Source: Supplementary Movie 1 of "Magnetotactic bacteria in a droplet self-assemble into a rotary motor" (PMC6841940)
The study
The authors enclose swimming magnetotactic bacteria (Magnetospirillum gryphiswaldense MSR-1), which carry an internal chain of magnetic particles, in water droplets suspended in hexadecane oil. They apply a uniform, constant magnetic field and study how the bacteria behave at different cell densities, field strengths and droplet sizes. Roughly half of the bacteria swim persistently towards magnetic north and half towards south.

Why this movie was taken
It is the overview of a crowded emulsion, with many droplets of different sizes in one field of view. Cell density is about 10^17 bacteria per cubic metre, too dense to see individual bacteria. Bacteria stay inside the droplets. Single panel, greyscale phase contrast, ×10 magnification, no fluorescent marker, viewed on an inverted microscope. The red arrow marked B gives the direction of the 4 mT field, which lies in the image plane. White scale bar 100 µm. The printed clock runs from 0 to 15 s; movies were recorded at 25 frames per second.

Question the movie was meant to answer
How does a dense bacterial suspension inside droplets behave under a constant magnetic field, and how does this compare from droplet to droplet?

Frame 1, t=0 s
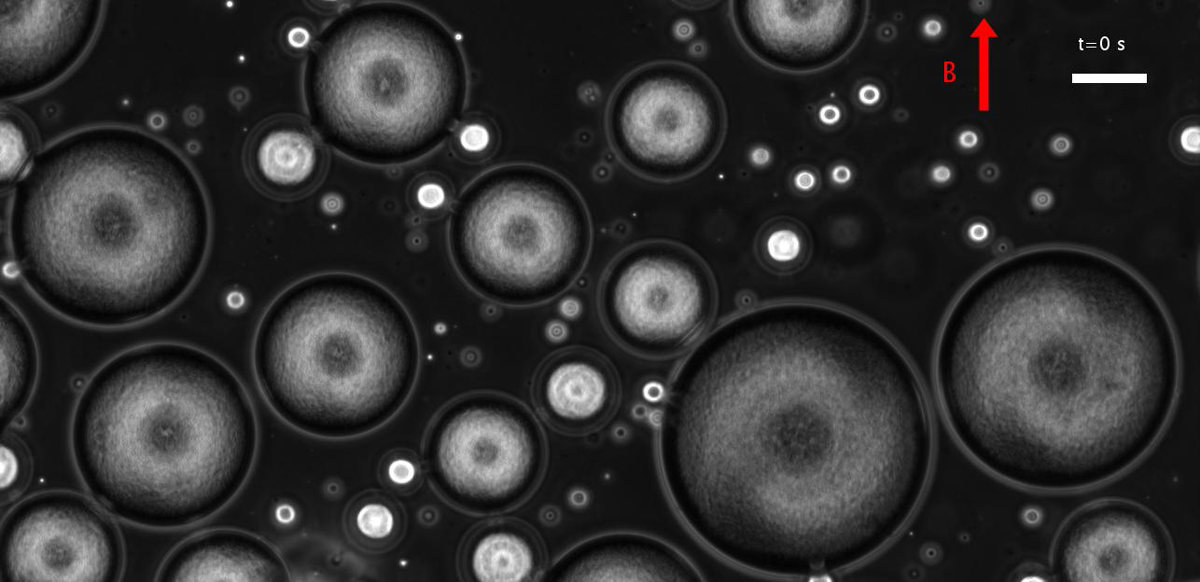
Each droplet is a sealed water compartment holding a dense population of Magnetospirillum gryphiswaldense, with hexadecane as the wall. The cell is a thin helical swimmer driven by rotating flagella at its poles. Its chain of membrane-bound magnetite crystals, the magnetosomes, acts as a compass needle: the field twists the cell into line but hardly pulls it along, so propulsion comes from the flagella. With north- and south-seekers roughly equal, the two groups should swim apart along B and press against opposite ends of the droplet. Each swimmer also pushes on the fluid, and the experiment asks whether these pushes, confined by a curved wall, add up to collective motion, and how that depends on droplet size.

At about 0.1 cell per cubic micrometre, a 200 µm droplet holds some 400,000 bacteria, so they appear only as fine grain. That grain fills the droplets, with short streaks in places that may be locally aligned cells or flow, and no obvious caps of cells have gathered at the field-facing poles. The dark rims and grey centres recur in droplets of very different size and are probably largely droplet optics, not cell distribution. A single frame cannot show whether the suspension is already circulating.

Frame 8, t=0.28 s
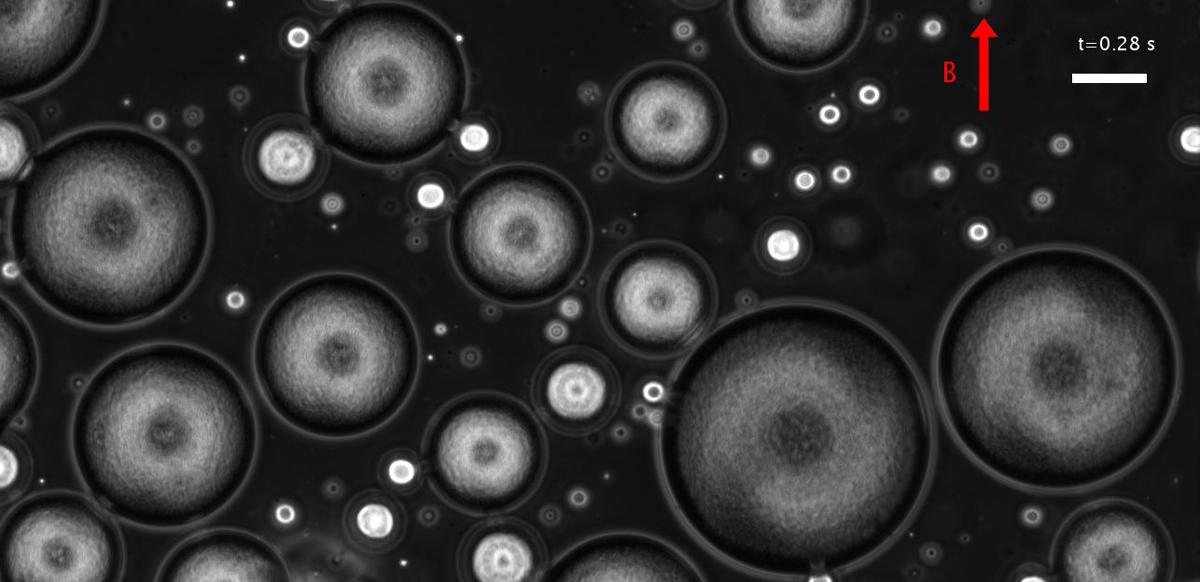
The bacteria are already turning the fluid inside the droplets. Single cells are too small to resolve, but the fine grain they make shifts coherently around each droplet centre: clockwise at about 16 µm/s at mid-radius in the largest droplet, 11 µm/s in the second largest and roughly 5–9 µm/s in several droplets 190–265 µm across. One droplet just below the second largest, cut off by the frame edge, turns the other way at about 3 µm/s.

This speed in the first 0.28 s implies that the collective state was established before the clock started. At the 20–40 µm/s typical of MSR-1, a cell would cover only about 5 to 12 µm, far less than the roughly 360 µm width of the largest droplet, so north- and south-seekers could not have sorted themselves within this interval. No caps stand out at the field-facing poles, and the grey centres recur in every droplet, which fits droplet optics.

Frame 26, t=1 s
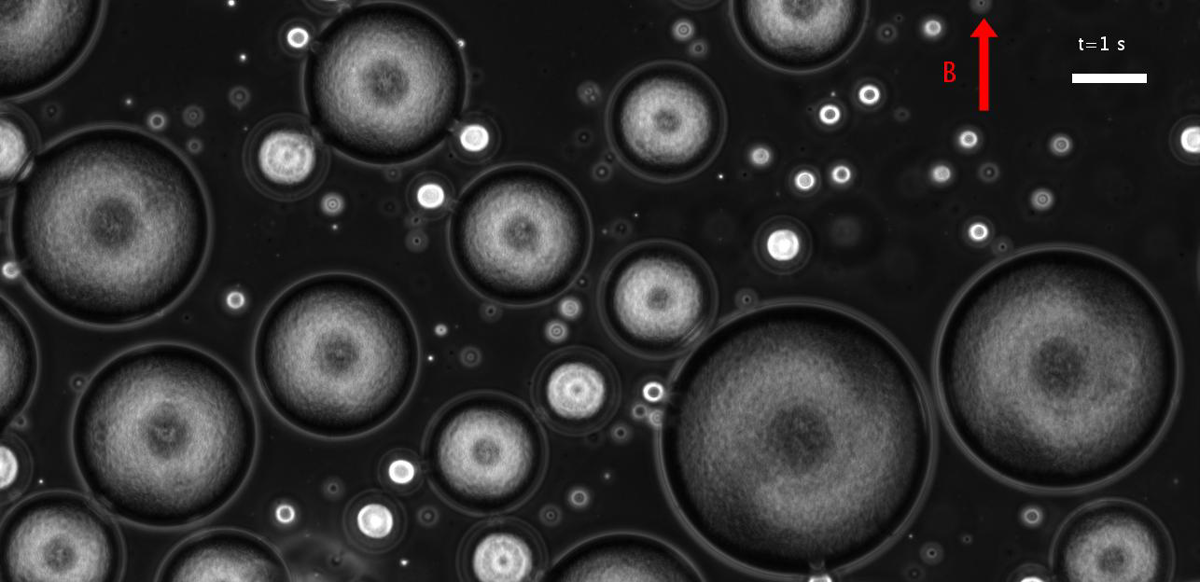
The bacteria keep the droplets circulating while the suspension looks steady on the scale of a whole droplet. The grain drifts clockwise at about 17 µm/s at mid-radius in the largest droplet, 10 µm/s in the second largest and 7–10 µm/s in most mid-sized ones. The exceptional droplet below the second largest still turns anticlockwise, at about 4 µm/s.

The rotation reaches the oil. A bright speck on the right flank of one droplet about 220 µm across slides some 7 µm down its rim, the clockwise direction there, so the moving interface drags the hexadecane with it.

In 0.72 s a typical swimmer covers 15–30 µm, a sizeable fraction of a small droplet, yet no growing polar caps appear. Probably the field was already on and the groups had sorted before the clock started, while flow carries cells away from the poles. The two largest droplets are unevenly shaded, most obviously on one lower flank, which may reflect uneven cell density or droplet optics.

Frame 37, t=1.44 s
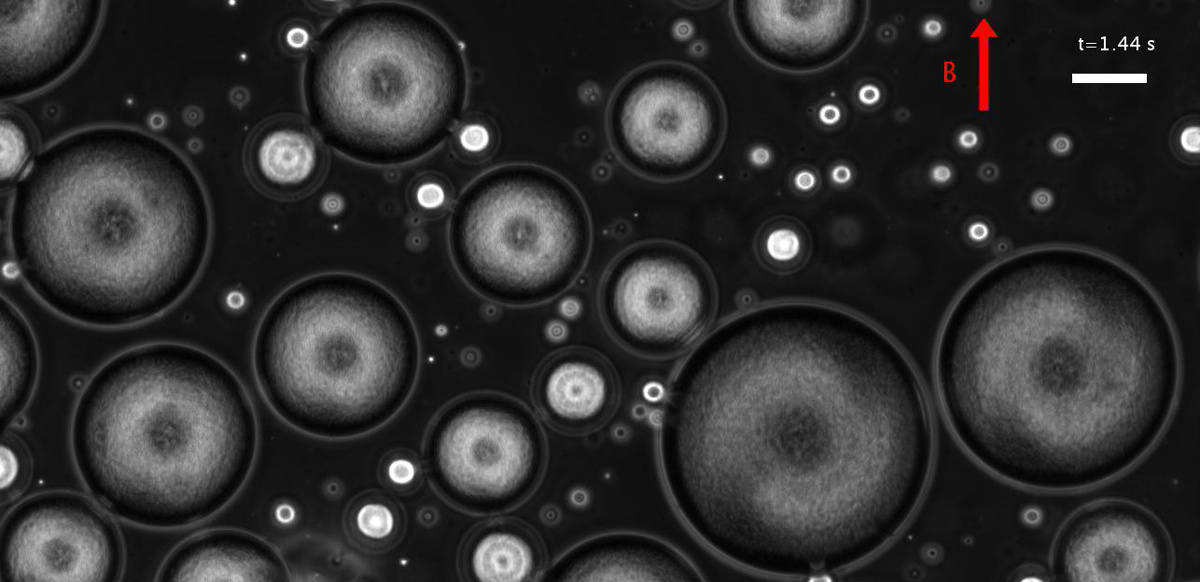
The bacteria keep reshuffling inside a suspension that is carried around as a whole. In droplets about 190 µm across, half of the grain's likeness to itself is lost in roughly 0.12 s, yet between successive frames its best match lies slightly clockwise, at about 7 µm/s here. In the largest droplet the same shift is about 18 µm/s. Local swimming therefore remakes the texture while a shared flow transports it, which is why single features are hard to follow by eye.

At the stated density, each square micrometre of image looks through up to about 20 cells in a 190 µm droplet, so the grain is an overlapping pattern and not a set of single bacteria. The brief bright slivers in some grey centres are probably chance overlaps shaped by the droplet's optics, and the streaks seen at the start are weak evidence for alignment. No polar caps appear: a circulation shared by opposing swimmers could keep removing the cells that arrive at the poles.

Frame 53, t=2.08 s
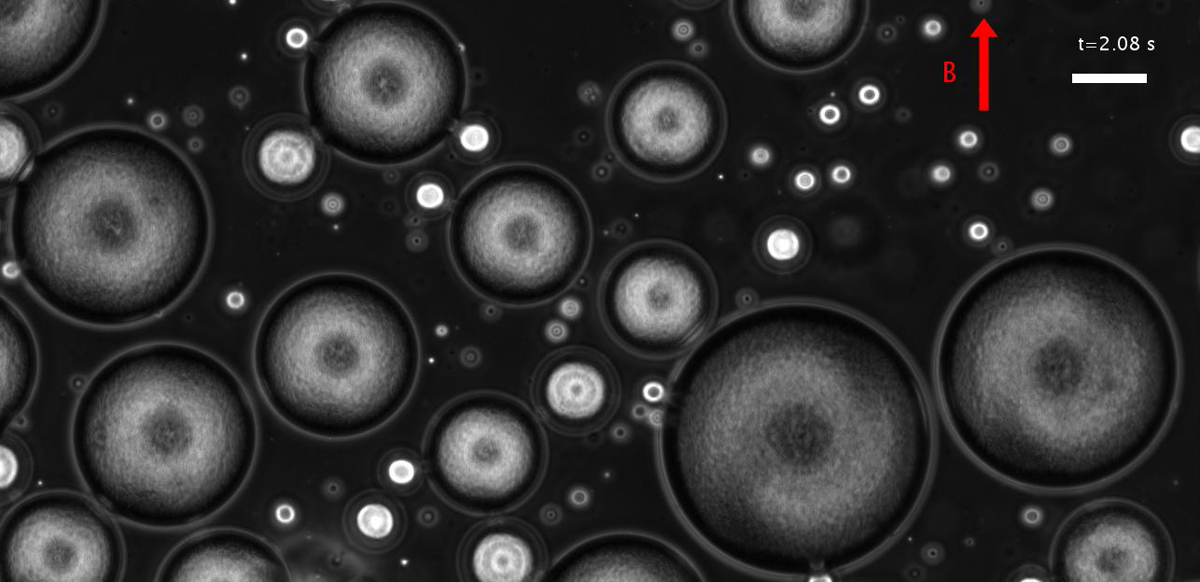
The bacteria keep every measurable droplet rotating, with no lasting change in pattern: about 17 µm/s at mid-radius in the largest, 11 µm/s in the second largest, and anticlockwise at about 5 µm/s in the one exception. Since the clock started, typical MSR-1 swimming would cover some 40 to 80 µm, comparable with the radius of a droplet about 150 µm across, yet no caps grow, so the population was probably already at steady state. In a companion recording by the same authors, a droplet without field showed no net rotation and needed about 5 s to reach full speed after the field came on.

Still droplets do not reveal how the thrusts balance: each swimmer's thrust is matched by drag inside the same sealed droplet, and a uniform field adds no pull. The field can add torque, however. Cells turned off B by the curved wall would be twisted back, and that torque passes to the fluid, so it is a plausible driver of the circulation seen here.

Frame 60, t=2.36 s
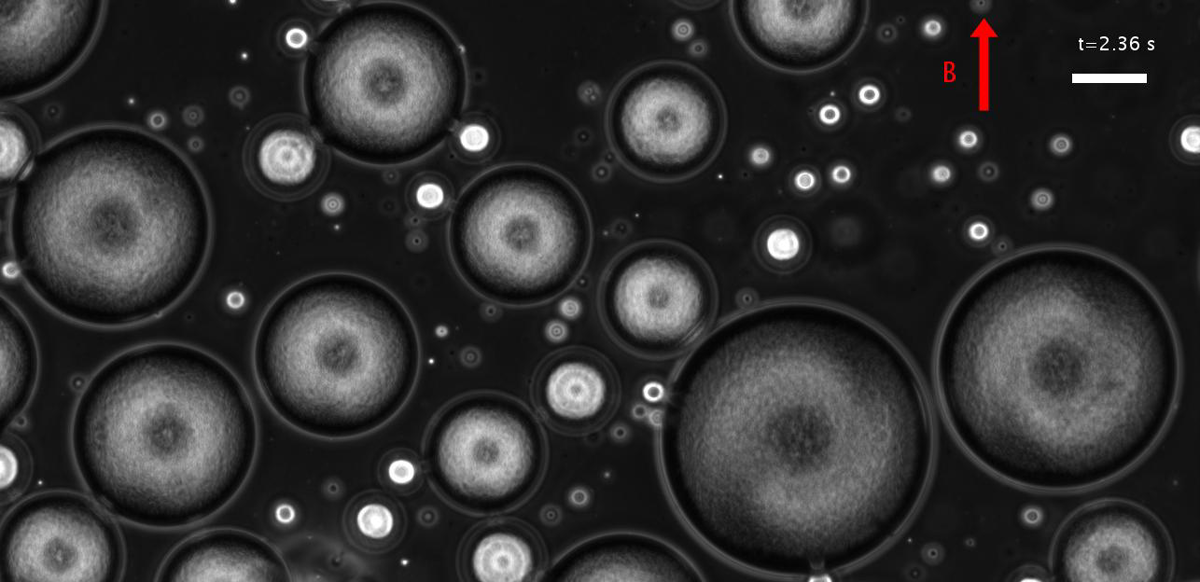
The bacteria keep swimming and trading places while the shared rotation carries them round: the grain is largely renewed within 0.28 s, but its frame-to-frame drift stays clockwise, about 19 µm/s at mid-radius in the largest droplet, 12 µm/s in the second largest and roughly 7–10 µm/s in those about 190–265 µm across. No caps grow and the droplets stay put.

The steady pattern does not mean that cells are slow to respond to the field. With magnetic moments measured for MSR-1 in other work, about 2.4 × 10⁻¹⁶ A m² (PMC5472611), 4 mT should turn a free cell into line within roughly a tenth of a second, far faster than it can cross a droplet. Grain bands in droplets about 190 µm across nevertheless appear to curve around the centre, including where that path runs across B. They are unlikely to show the cells' own alignment; shearing by the measured circulation, or the curved droplet's optics, is more plausible.

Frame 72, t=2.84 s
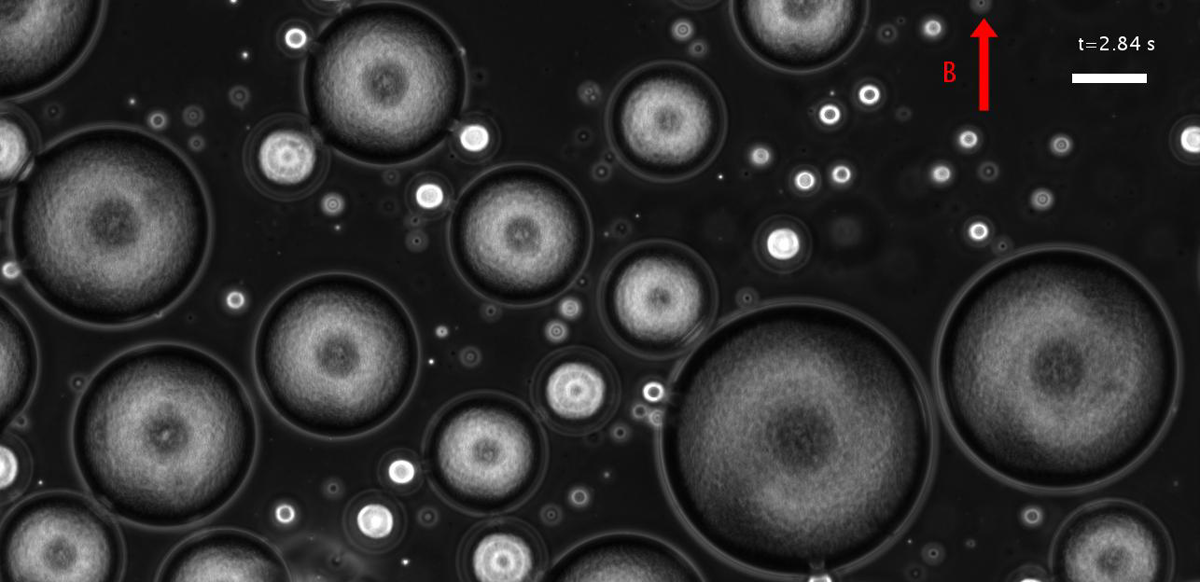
The bacteria's circulation is not even around the droplet, and its weak spots coincide with the dark shading. In the two largest droplets two flanks are darker, one just clockwise of the field-facing pole and one just clockwise of the opposite pole. Near these flanks the tangential flow slows to about 6 µm/s in the largest droplet and about 2 µm/s in the second largest, against roughly 15 and 12 µm/s near the poles. Between these zones the core turns clockwise as before, at about 18 and 12 µm/s.

A field along B alone would not favour one side. Clockwise flow could, by carrying north-seekers past one pole and south-seekers past the other until swimming against the wall balances the push; their crowding would probably darken the zone and hold up the flow. Tilted illumination is less likely to pick out the diagonal pair, although smaller droplets, brightest on one side, show that some lighting bias exists. Grain renewal and droplet positions are unchanged, so activity is sustained without visible polar caps.

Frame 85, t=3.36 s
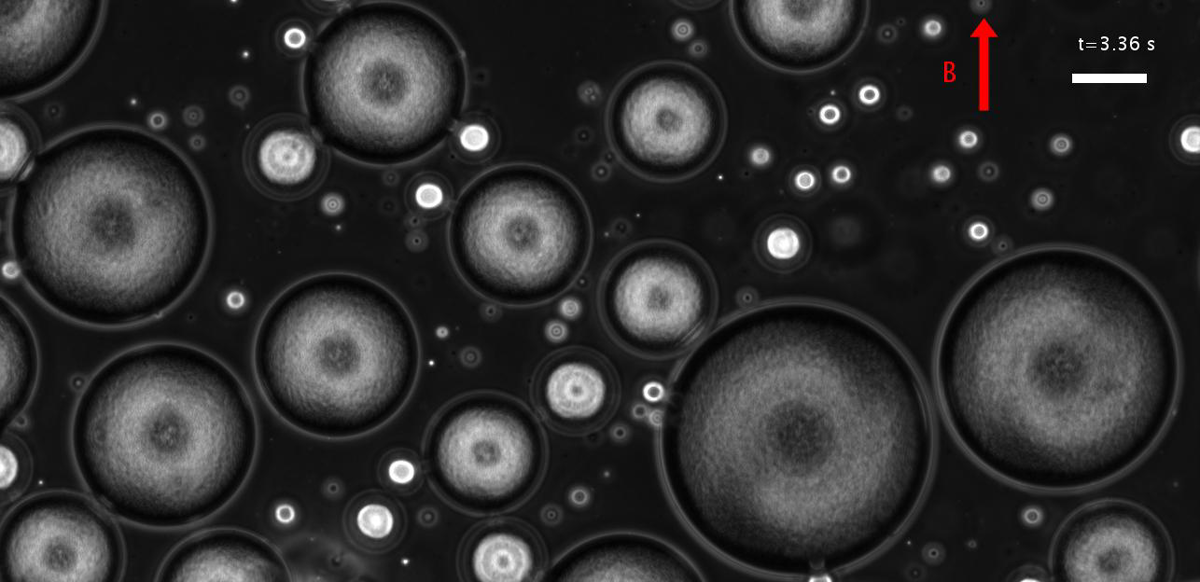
The bacteria keep the droplets turning, and the oil confirms it. A rotating droplet surface should drag hexadecane, and two oil-borne particles now ride along droplet rims: one on the right flank of the second-largest droplet moves about 4 µm in 0.52 s, near 8 µm/s, and the bright speck on a 220 µm droplet slips about the same distance down its rim. Both move clockwise, matching the grain inside, which drifts at about 12 and 9 µm/s in those two droplets. Small droplets farther out barely move, as expected if dragged oil slows with distance.

At typical MSR-1 speeds a cell would have covered some 65 to 130 µm since the clock started, enough to cross most or all of a droplet 80 µm across, yet even these show no growing caps, which supports a population already at steady state. In one droplet about 190 µm across the grain again forms fine arcs around the centre; cells sheared along the shared flow could produce them.

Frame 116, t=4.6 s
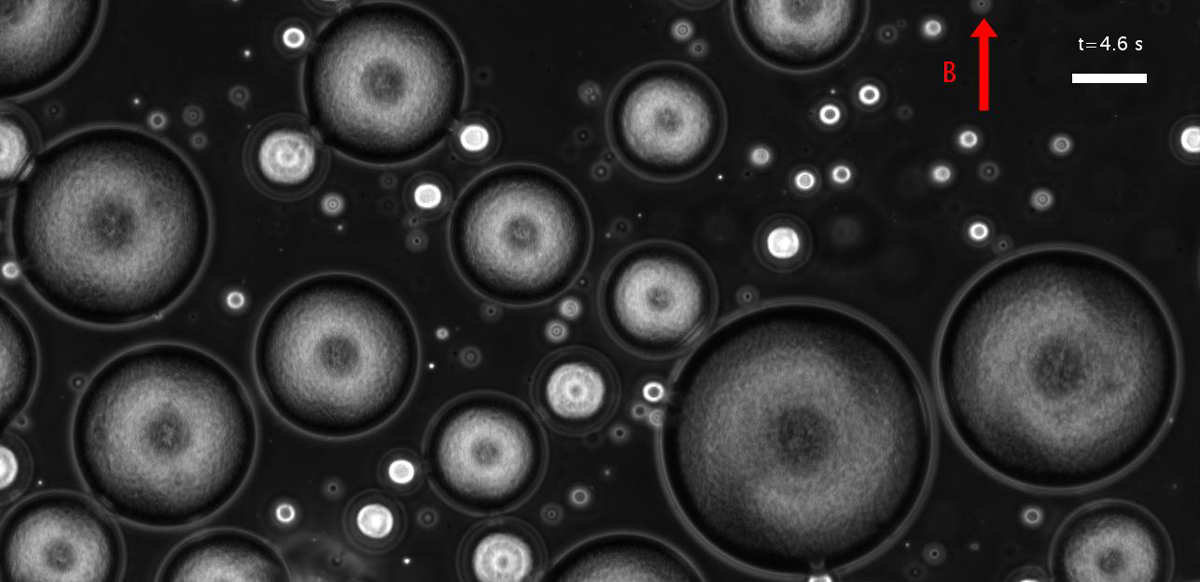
The bacteria keep the circulation going with no new arrangement: the grain drifts clockwise at about 18 µm/s at mid-radius in the largest droplet, 12–13 in the second largest and 11 in the large left-hand one. The particle on the right flank of the second-largest droplet moves 12 µm along its rim in 1.24 s, about 10 µm/s in the same sense. At typical MSR-1 speeds, 4.6 s allows about 90 to 180 µm of travel, enough to cross many mid-sized droplets, so the continued absence of polar caps strengthens the steady-state reading.

The two largest droplets keep their pair of dark, slow-moving flanks, each just clockwise of a magnetic pole. The pairing fits opposite populations, north-seekers at one end and south-seekers at the other, both carried off the field axis in the same rotational sense. That these zones hold crowded cells remains a guess, since curved-wall optics also shape the shading.

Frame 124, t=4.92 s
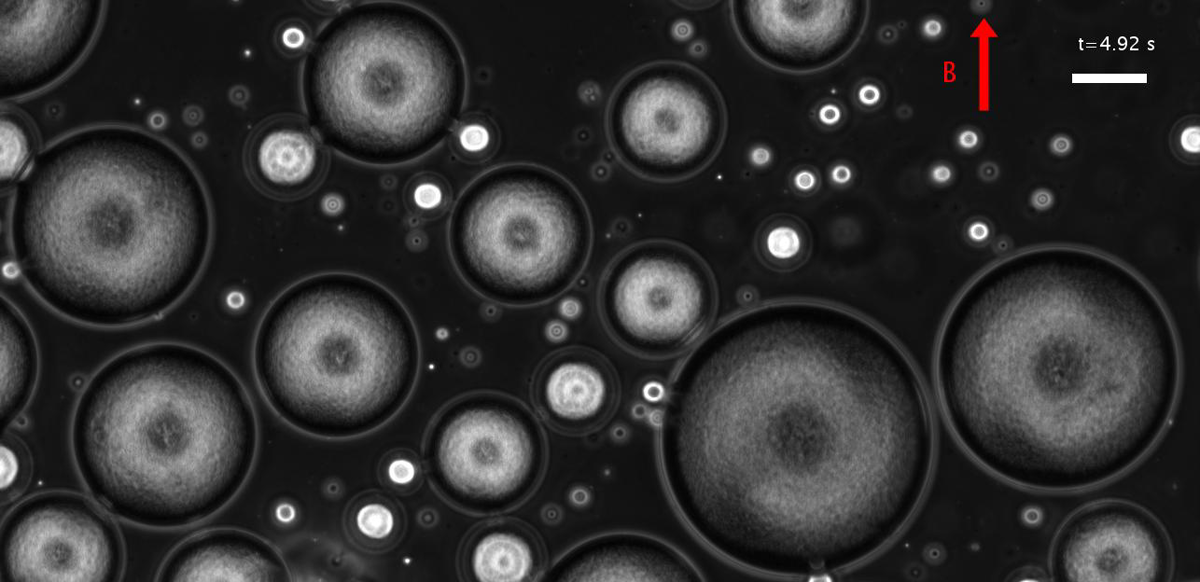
The bacteria keep swimming and circulating at an undiminished rate, with no new arrangement in any droplet: mid-radius drift is still about 19 µm/s in the largest and 12 µm/s in the second largest. Even the droplet with an 80 µm bright interior turns clockwise, at only a few micrometres per second, so collective motion is not confined to the largest compartments. The one exceptional droplet still turns anticlockwise. The paired dark flanks of the two largest droplets persist while the grain within them is replaced, meaning that any crowding there is maintained as individual cells come and go.

Sustained swimming also requires fuel. Proton flow drives the flagellar motors, and respiration usually maintains it. At this density, cells could draw down oxygen quickly, but hexadecane dissolves oxygen well and probably resupplies it through the wall. No droplet's activity is visibly fading.

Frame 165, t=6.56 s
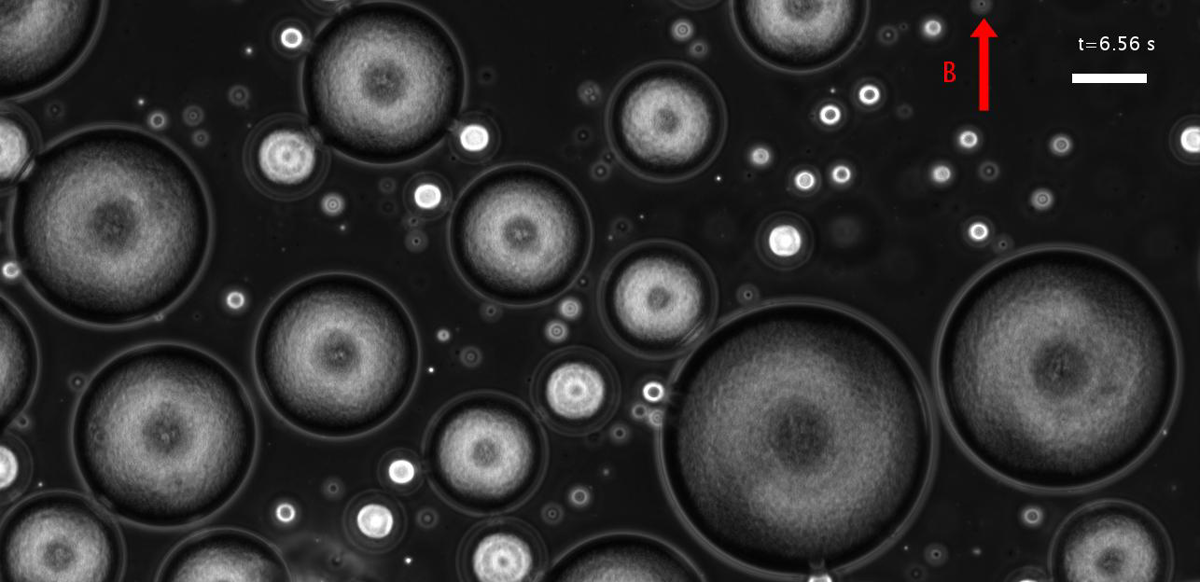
The crowded droplets keep their collective rotation, and the oil reports how it is passed outward. An oil-borne particle beside the second-largest droplet covers roughly 16 µm along the rim in 1.64 s, about 10 µm/s, moving down the right flank in the clockwise direction. The grain inside drifts the same way, at about 12 µm/s at mid-radius, so the bacteria turn the water and the moving interface drags the hexadecane. Smaller shifts beside several other droplets mostly fit this sense, rightward above and downward on the right, while most neighbours barely move. A shared drift of the chamber would not do that.

Clockwise flow also fits the paired dark flanks, since it would carry cells crowded at each magnetic pole toward just those sides. Where such cells press into the sloping wall, the wall would tilt them anticlockwise off B; the field would twist them back clockwise, and that torque could sustain the rotation. The exceptional droplet still turns anticlockwise, so the sense is not forced on every droplet.

